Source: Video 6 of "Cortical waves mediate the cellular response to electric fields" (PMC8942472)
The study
The authors electrofuse Dictyostelium discoideum cells into giant cells, place them on flat or nanoridged surfaces, apply a constant electric field, and film the waves of signalling and actin activity at the cell cortex.

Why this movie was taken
It images two markers at once in a field. The cells co-express limE-RFP (red, filamentous actin) and PHcrac-GFP (green, the membrane lipid PIP3). The confocal plane is the basal surface, on a ridged substrate. Panels: left limE, middle PHcrac, right merge. Several cells are in view; the caption refers to a giant cell without marking it. A 20 V/cm field is on from 0 min with the cathode at the left; it is reversed, cathode at the right, at 35 min (34 min in a related figure). A printed label gives field strength and direction; the arrow points to the cathode side, although the minus sign stays at the left after reversal. One frame every 10 s; printed clock (min:s) 00:10 to 54:10. Scale bar 10 µm.

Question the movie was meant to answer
How do the F-actin and PIP3 signals compare in location and movement during the field and after its reversal?

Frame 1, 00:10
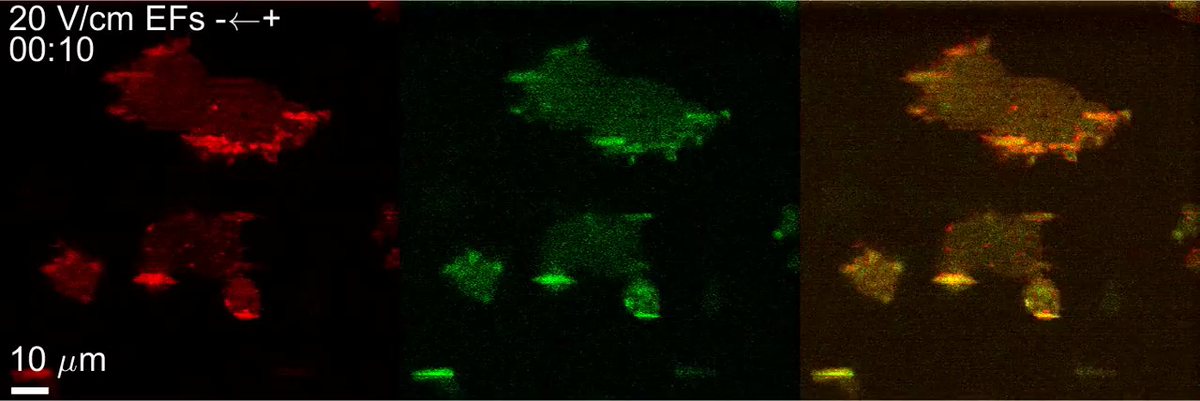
Each Dictyostelium cell here carries an excitable cortex: Ras and PI3K activity raises PIP3 in patches of membrane, and these patches promote branched actin assembly that pushes the edge out or grips the substrate. Other work shows that such patches spread as waves, because activation feeds on itself and slower inhibition follows behind. Ridges can also nucleate and guide actin, so the cells are receiving a textural cue as well as an electrical one. PHcrac reports PIP3 and limE reports F-actin, both at the basal surface. The experiment asks whether the two stay coupled as the field biases them, and whether both re-aim when it reverses.

Ten seconds into the field, the cells show no common cathodal front. The largest, about 60 µm long and therefore probably a fused giant, has its strongest F-actin along one flank toward the anode-side half, with smaller protrusions at both its cathode- and anode-facing ends. PIP3 is enriched in many of the same places, but its peak on that flank covers a shorter stretch than the actin. Neighbouring cells also have overlapping patches. Several are drawn out into streaks along the field axis, probably following the ridges. Small interior actin puncta lack clear PIP3 partners, so some actin probably assembles independently of PIP3 patches.

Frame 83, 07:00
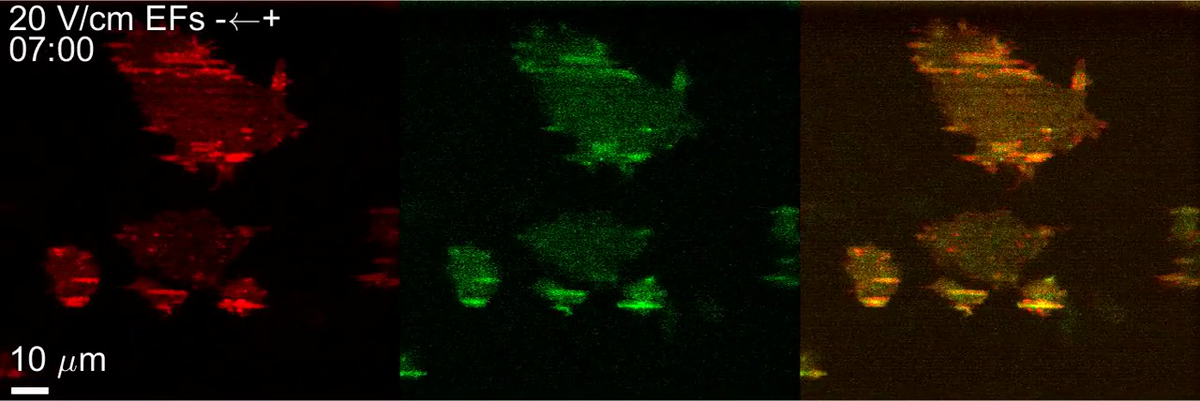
The giant cell's cortex is turning over patches of activity within about a minute, but the field has not yet gathered them into a cathodal front. PIP3 and F-actin streaks spread from the flank into the basal interior by 04:50. By 07:00 much of the interior is quieter, and the strongest streaks lie near the cathode-side upper corner and the opposite lower flank. This fits excitable waves that fire and then go refractory, with ridges probably channelling them into lines. The cell widens across the field axis and its anode-side end draws in, with little net advance toward the cathode.

The two markers largely coincide in these streaks. They match less well near the anode-side end, where an actin-rich band crosses the ridges and extends as projections, first on one flank and then on the other, with weaker PIP3. Actin there may be sustained by other inputs, or may outlast its PIP3 signal.

The mid-sized neighbour shows mostly actin puncta and little PIP3 patterning, so responsiveness varies between cells.

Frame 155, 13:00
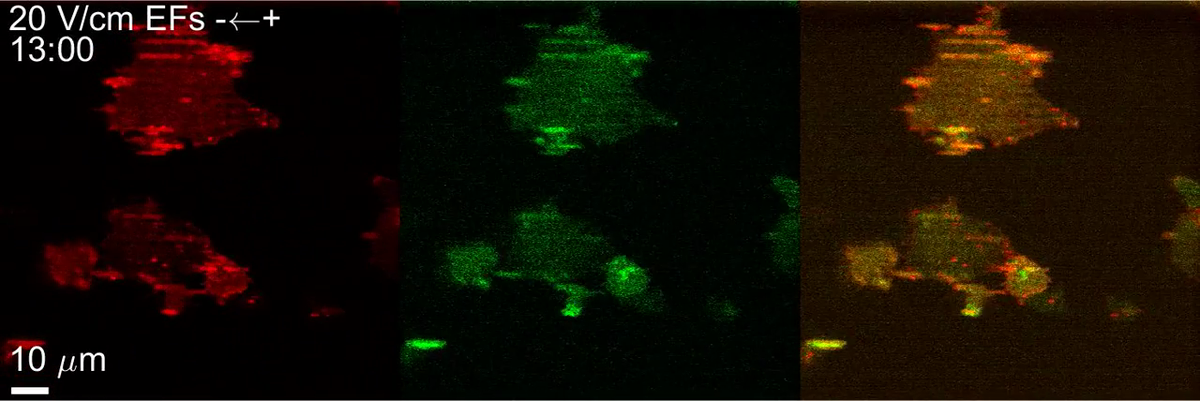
The giant cell is starting to polarise along the field. Its anode-facing end narrows into a tapered tail and draws in by several micrometres, while its flank facing the cathode fills outward. Actin and PIP3 patches repeatedly light up along that flank, and the patch on the lower margin is replaced by successive patches nearer the cathode, ending at 13:00 as a strong overlapping cluster. Probably the field lowers the firing threshold toward the cathode, and contraction helps withdraw the rear. The bias is incomplete, because at 13:00 ridge-aligned streaks also reach the upper anode-side shoulder.

The markers agree best in these protrusive patches. The tail's margins carry actin puncta with little PIP3, so actin there probably serves adhesion or contraction. The tail tip is different: a bright PIP3 spot sits there from about 09:50 to 12:10, so the far rear can still fire for minutes while it tapers.

The mid-sized neighbour proves less quiet than I suggested: from 08:00 an actin streak persists for minutes at its cathode-side edge with only faint PIP3. By 13:00 a thin process carrying both markers extends from its lower border to the small cell on its cathode side.

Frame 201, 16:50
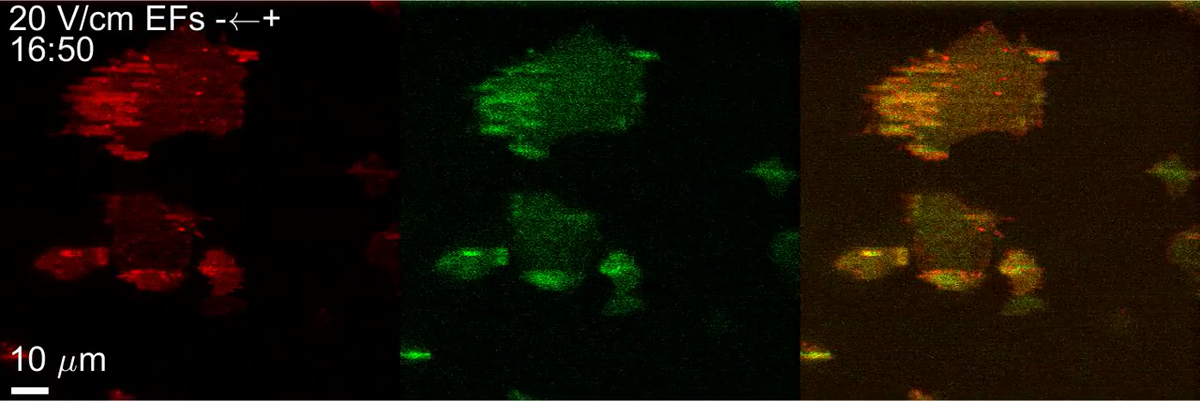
The giant cell now builds a broad front toward the cathode, turning the partial bias at 13:00 into clear polarity. The F-actin and PIP3 cluster on its lower margin strengthens first, reaches the cathode-facing edge by 14:50, then activity fills along that flank across the ridges. By 16:50 ridge-aligned streaks occupy roughly the cathode-facing third of the base, and this edge has advanced about 10 µm. Either the wave spread sideways or new patches fired beside it; the field probably favours both by lowering the threshold there.

At the rear, the tapered tail shortens steadily from 13:00, losing about 7 µm by 14:40, and then becomes a blunt margin, so the rear withdraws before the front is complete. The competing anode-side shoulder shrinks to a small patch with both markers, perhaps because the front depletes shared activators or raises global inhibition.

The markers share the front's overall extent, while scattered rear actin puncta mostly lack PIP3. The strong overlapping patch at the mid-sized neighbour's lower border belongs to a separate small cell that moves up against it from 13:20. The neighbour itself shows only puncta and thin streaks, so alignment remains uneven between cells.

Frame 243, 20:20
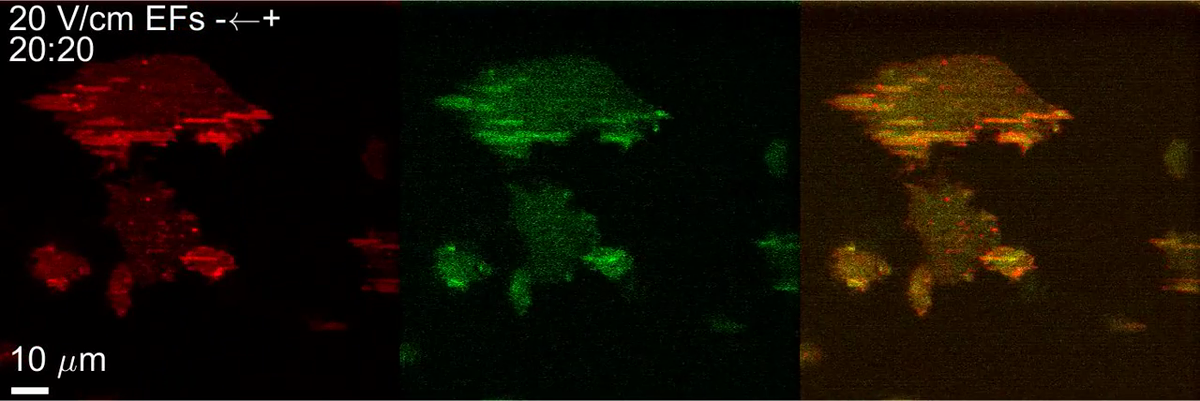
The giant cell keeps its cathodal front while starting a second protrusive zone, so its polarity is weaker than at 16:50. The broad cathode-facing patch breaks into ridge-aligned F-actin and PIP3 streaks by 18:00, and the cortex behind it dims, consistent with refractoriness after firing. The streaked edge still advances by roughly 10 µm.

From 18:30, activity builds along the lower margin, and a new projection grows from the lower anode-side corner while the upper anode-side shoulder draws in obliquely. The cell lengthens along the field and ridges. The field therefore biases where patches fire without forbidding them elsewhere; recovered excitability, ridge guidance, or both could allow this second zone.

Both markers mark the front and lower margin, but actin is relatively stronger than PIP3 in the anode-side projection, so the brightest actin loses its cathodal bias by 20:20 while PIP3 keeps a weak one.

The small cell pressed against the mid-sized neighbour's lower border slides toward the cathode and stretches across the field into a narrow body, still in contact.

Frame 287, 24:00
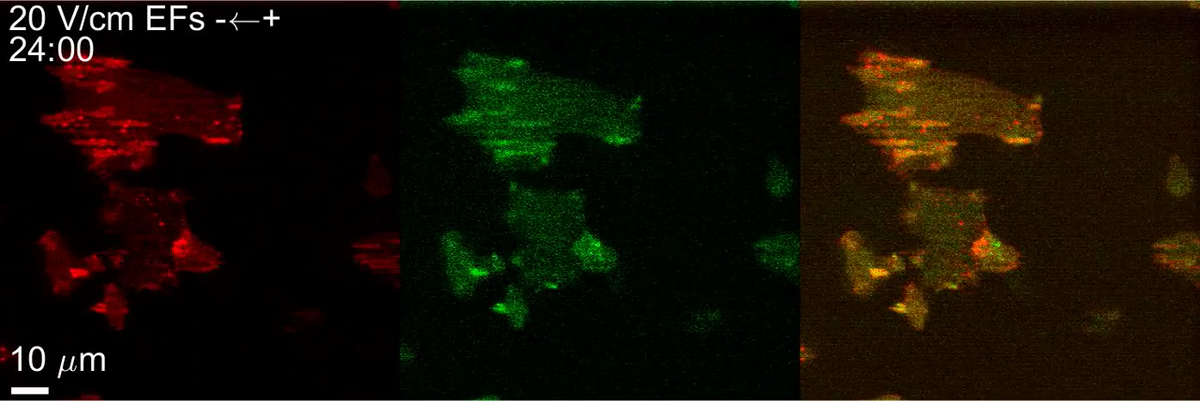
The giant cell re-concentrates its activity at the cathode-facing front as the second protrusive zone dies down. That lower anode-side margin stays rich in F-actin and PIP3 until about 22:50, then shrinks to small patches, and the anode-facing end becomes blunt and withdraws by about 7 µm. Reduced cortical excitation there probably allows contraction to win.

The front broadens rather than advances. Its pointed tip pulls back after 21:30, while new ridge-aligned patches build the upper and lower corners, leaving three or so lobes across the ridges by 24:00. Refractory cortex at the old tip may have let its neighbours fire instead. The lower corner grows across the field until, from about 21:40, it touches or nearly touches the mid-sized neighbour. The markers share these lobes, whereas the anode-facing rim carries actin puncta with weaker PIP3.

The small cell on the neighbour's anode side concentrates actin at their contact with less PIP3, perhaps through adhesion, although that side also faces the cathode. The narrow small cell detaches from the neighbour and fires both markers at its cathode-facing edge.

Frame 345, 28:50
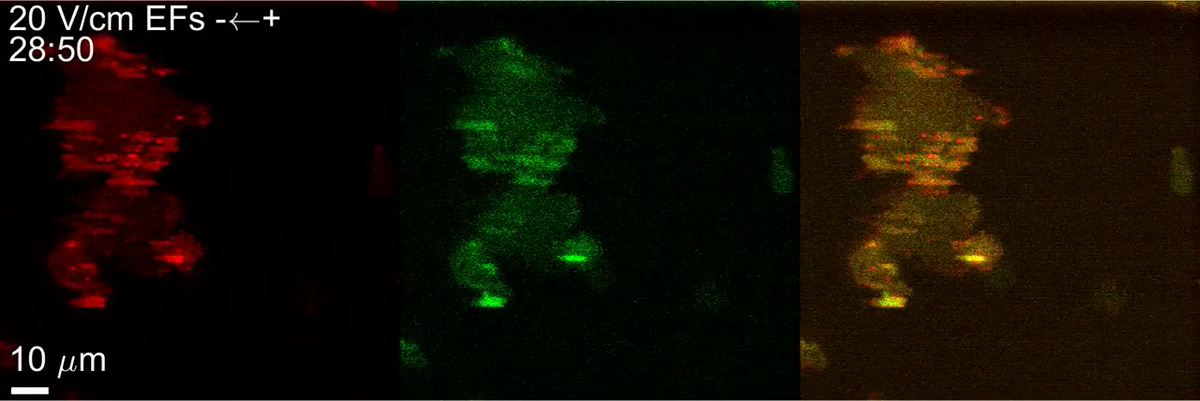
The giant cell's front splits in two, so the cell now spreads across the field and ridges more than it advances toward the cathode. Between the upper and lower lobes, the middle of the cathode-facing edge falls quiet by 26:30, probably through refractoriness, and one streak returns there by 28:20. The lower lobe's F-actin and PIP3 patches extend back along the flank toward the anode and outward across the ridges. A gap from the mid-sized neighbour is open at 24:50, but the lobe meets that cell again by 27:50. The field apparently disfavours the far rear more than the sides.

The anode-facing end re-extends slightly from 24:20, with an actin-rich streak and some PIP3 lasting until about 26:50. It then narrows into a stalk and withdraws about 7 µm, mostly after 27:10, as PIP3 fades and actin puncta remain. Contraction probably wins once excitation ends.

The markers overlap in the lower lobe, but at 28:50 actin is somewhat stronger relative to PIP3 in its anode-side half, perhaps reflecting older activity. The small cell on the neighbour's anode side replaces its actin-rich contact with a bright streak carrying both markers, so adhesion alone no longer explains its activity.

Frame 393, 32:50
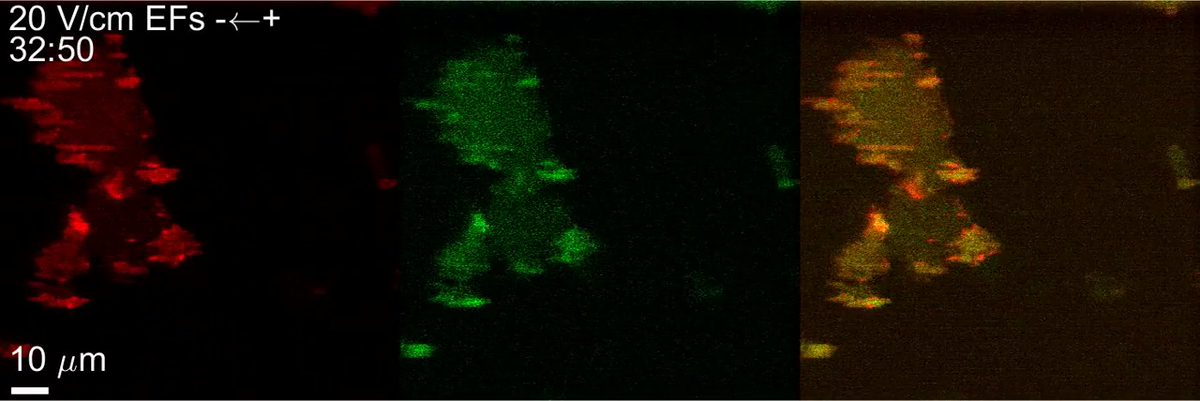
The giant cell turns its sideways spread back into movement toward the cathode. The broad band of F-actin and PIP3 streaks in its lower body largely clears by 30:10, probably as that cortex becomes refractory. A patch then fires at the lower cathode-facing corner, and activity extends up that edge until several ridge-aligned lobes line it by 32:50. The anode-side stalk is absorbed by about 30:50, and front and rear both shift roughly 10 µm toward the cathode, so protrusion and retraction are now coordinated. The rear margin is smooth and mostly quiet, but from about 31:30 a small patch with both markers builds on its upper shoulder, so rear firing is not abolished.

The markers match across the cathodal lobes. At the contact with the mid-sized neighbour, a lasting actin cluster becomes a crescent with weaker PIP3, perhaps sustained by adhesion or tension, while a projection beside it extends toward the anode with both markers. Its owner is unclear, but it shows that contact or ridges can still compete with the field.

The small cell on the neighbour's cathode side also fires both markers at its end facing the neighbour, across the field. The label still shows the original field direction, so this is the polarity that reversal will challenge.

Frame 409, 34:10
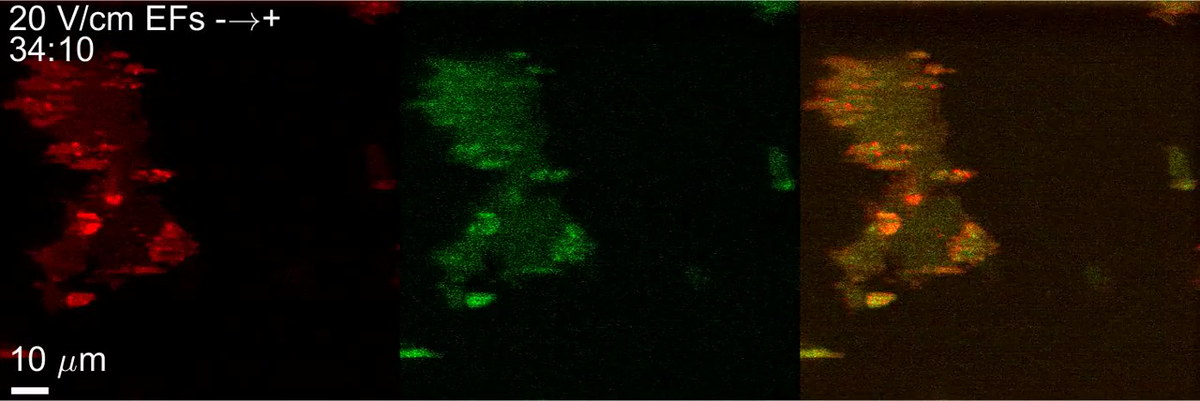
The giant cell has not yet repolarised: the label first shows reversal at 34:00, having still shown the old direction at 33:50, and at 34:10 most F-actin and PIP3 patches still line the former cathodal side. These lobes barely advance, and actin in the middle and lower ones breaks into brighter spots from 33:30, so this remodelling starts before reversal and probably reflects ageing waves.

On the opposite upper shoulder, which now faces the cathode, small actin-rich streaks also build before the switch, so they could seed a new front but are not evidence of one. The projection beside the cell contact argues against an instant response: it lengthens until 33:50, then shortens and fragments although it now points toward the cathode.

The contact crescent condenses into a compact actin spot with weaker PIP3, and the mid-sized neighbour fires a streak of both markers along its own lower border. The small cell on that neighbour's new-cathode side opens its patch into a ragged ring by 33:50, clearer in actin than in PIP3, perhaps a small wave whose centre has become refractory, or a macropinocytic cup.

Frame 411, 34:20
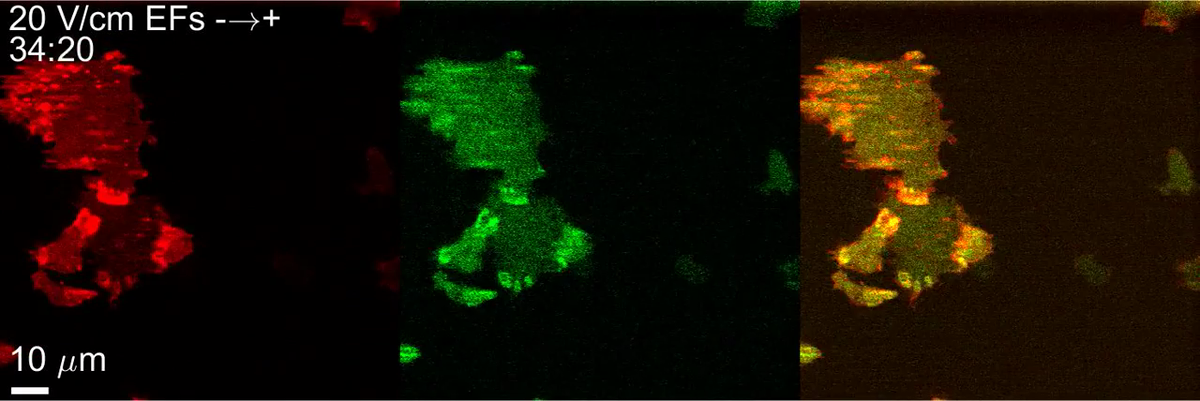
The giant cell still has its old polarity: F-actin and PIP3 streaks fill the former cathodal side, now facing the anode, while the new cathode-facing edge carries only small actin spikes and patches. A built front probably sustains itself through local positive feedback before the new bias can override it.

The cortex elsewhere is remodelled. The giant cell's lower lobes merge into a straighter margin, and the projection beside the cell contact disappears. The compact actin spot there becomes a broad band now clearly carrying PIP3, so adhesion or tension alone explains it less well. The small cell attached to the neighbour's new-cathode side keeps its patch, with actin strongest where it meets the neighbour, while the neighbour shows a few PIP3-bright spots on its lower border. The narrow small cell spreads into an arc.

All cells change and brighten together, and the pattern shifts in this one step about as much as it normally does in a minute. An acquisition break or refocus is therefore likely, so neither speeds nor signal increases are reliable here, and the actual reversal may fall in this gap.

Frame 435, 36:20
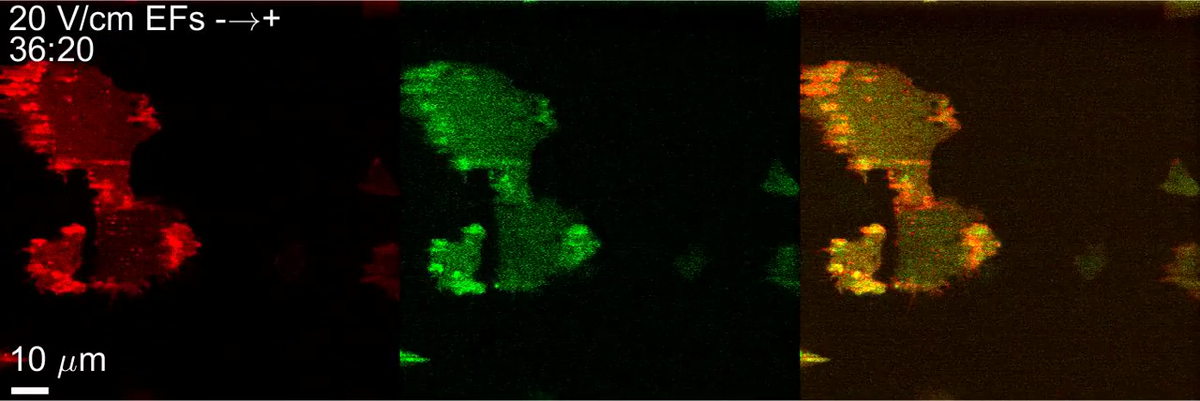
The giant cell starts a second, cathode-facing front before its old one has shut down. On the new cathode side, small actin projections grow from 34:40, a compact patch carrying PIP3 is evident by 35:20, and by 36:20 that shoulder has bulged out by up to 4 µm. On the opposite side, long ridge-aligned streaks clear from the interior, leaving both markers mainly in a ragged rim that has barely withdrawn. Repolarisation thus looks like gradual replacement, with waves newly firing where the threshold has probably dropped while the old front ages, rather than one front turning around. Neutrophil-like cells on ridges also start new waves on the new cathode side, apart from the old front [PMC9092214].

The lower giant-cell body narrows to a neck, and its contact band holds until about 35:00, then fragments in both markers. The small cell attached to the mid-sized neighbour's cathode side keeps its bright patch of both markers, whereas the neighbour itself loses its lower PIP3 spots and shows mainly actin puncta.

The small cell on the neighbour's anode side pulls away, opening a gap, but touches the arc-shaped narrow cell below it.

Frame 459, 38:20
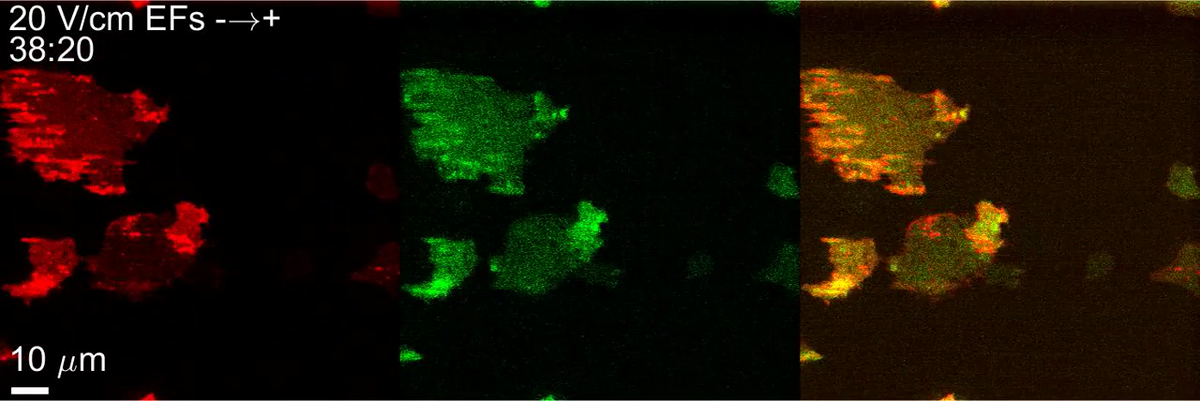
The giant cell still supports two competing fronts, and the old one has revived: between 36:40 and 38:20, ridge-aligned F-actin and PIP3 streaks refill the lower part of its anode-facing side, where the margin advances by roughly 6 µm against the new bias. Recovered excitability and local feedback probably let this cortex fire again, so the gradual replacement I described is not steady. The cathode-facing shoulder persists but gains only a few micrometres, with small, intermittently bright PIP3 spots in its actin-rich tip.

The neck to the mid-sized neighbour parts soon after 37:00 and is drawn into the giant cell as a lower lobe whose end remains richer in actin than PIP3. The small cell on the neighbour's cathode side shifts its overlapping patch upward and pushes out a lobe by 38:20, across the field rather than along it. The neighbour's own base keeps PIP3-poor actin puncta. The small anode-side cell loses its upper actin-rich lobe, and both markers concentrate where it meets the narrow cell below it, so reorientation still varies between cells.

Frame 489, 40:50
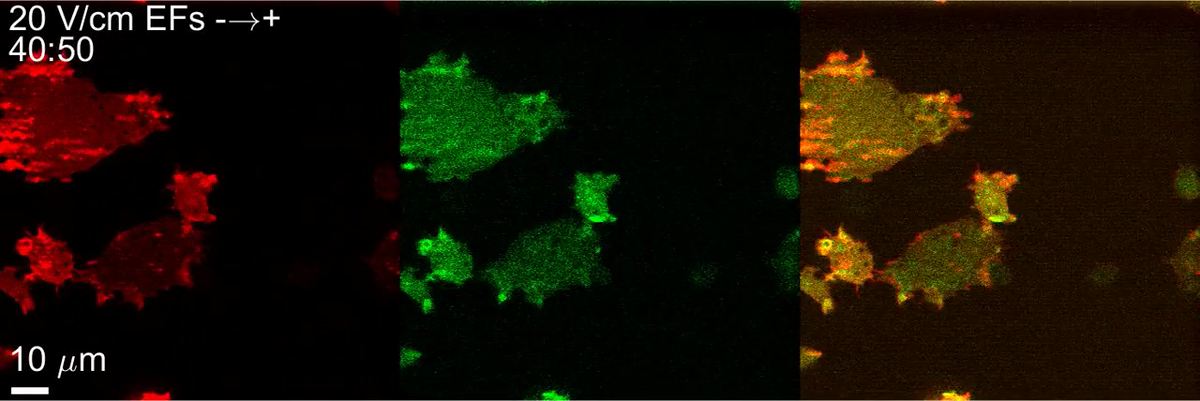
The giant cell lets the revived anode-side activity decline but still does not commit to the cathode. Its anode-facing edge first spreads further, leaving the recorded area by 39:30, and then its ridge-aligned streaks thin, more clearly in PIP3 than in F-actin, so actin is probably outlasting the lipid signal. The lower lobe is absorbed between 39:20 and 40:10, while from 39:30 a new patch of both markers pushes the upper margin out by about 4 µm, across the field. The cathode-facing tip fires both markers in small spots and barely advances, so excitability has probably recovered in several places while the new bias remains weak.

The small cell on the mid-sized neighbour's cathode side draws away on a thin neck, its markers brighter throughout than the neighbour's. The neighbour's own cathode-facing edge now gains actin with weak PIP3. By 40:50 the small cell's end facing it is conversely richer in PIP3.

The small anode-side cell begins to part from the narrow cell below it and at 40:30 forms a ring of both markers, perhaps a macropinocytic cup.

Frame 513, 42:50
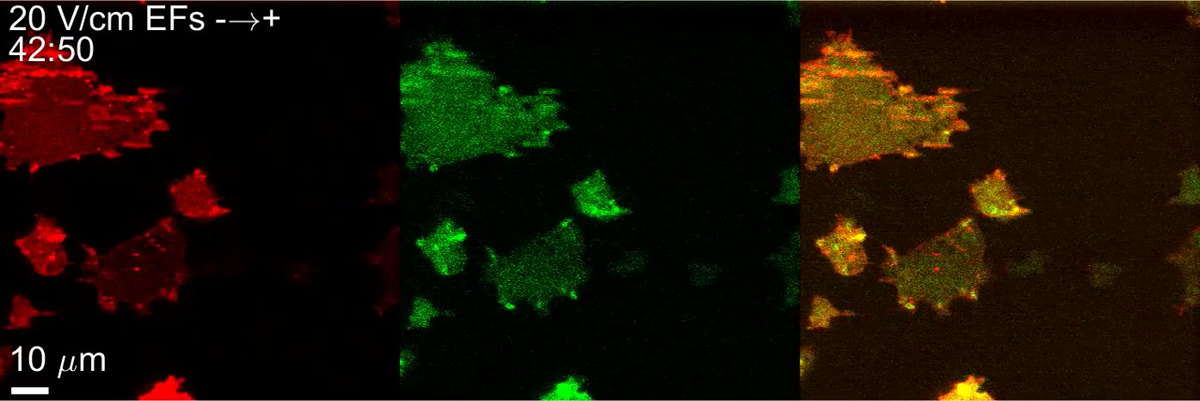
The giant cell is now shifting its activity toward the cathode, reversing the balance at 38:20. Its anode-side streaks clear progressively from the lower body, leaving a mostly quiet margin by 42:30, while F-actin lobes broaden the cathode-facing tip across the ridges by about 5 µm. Ridge-aligned streaks also reach back from this tip, as if excitation spreads into recovered cortex. The tip barely advances, and the upper margin stays active, so this is a wider front rather than committed migration. PIP3 marks the tip as smaller edge spots, less continuously than actin.

The mid-sized neighbour loses its cathode-side actin projections after 41:10 and withdraws that edge by several micrometres, so that brief activity was not a stable front. Small PIP3-bright spots do appear at the tips along its lower margin, so its edge can signal even though its basal puncta mostly do not. The small cell frees itself from this neighbour and gathers both markers at its lower cathode-side corner.

The small anode-side cell's ring collapses into a patch, consistent with cup closure or wave decay. It briefly touches the narrow cell again through a thin process, then the two separate clearly.

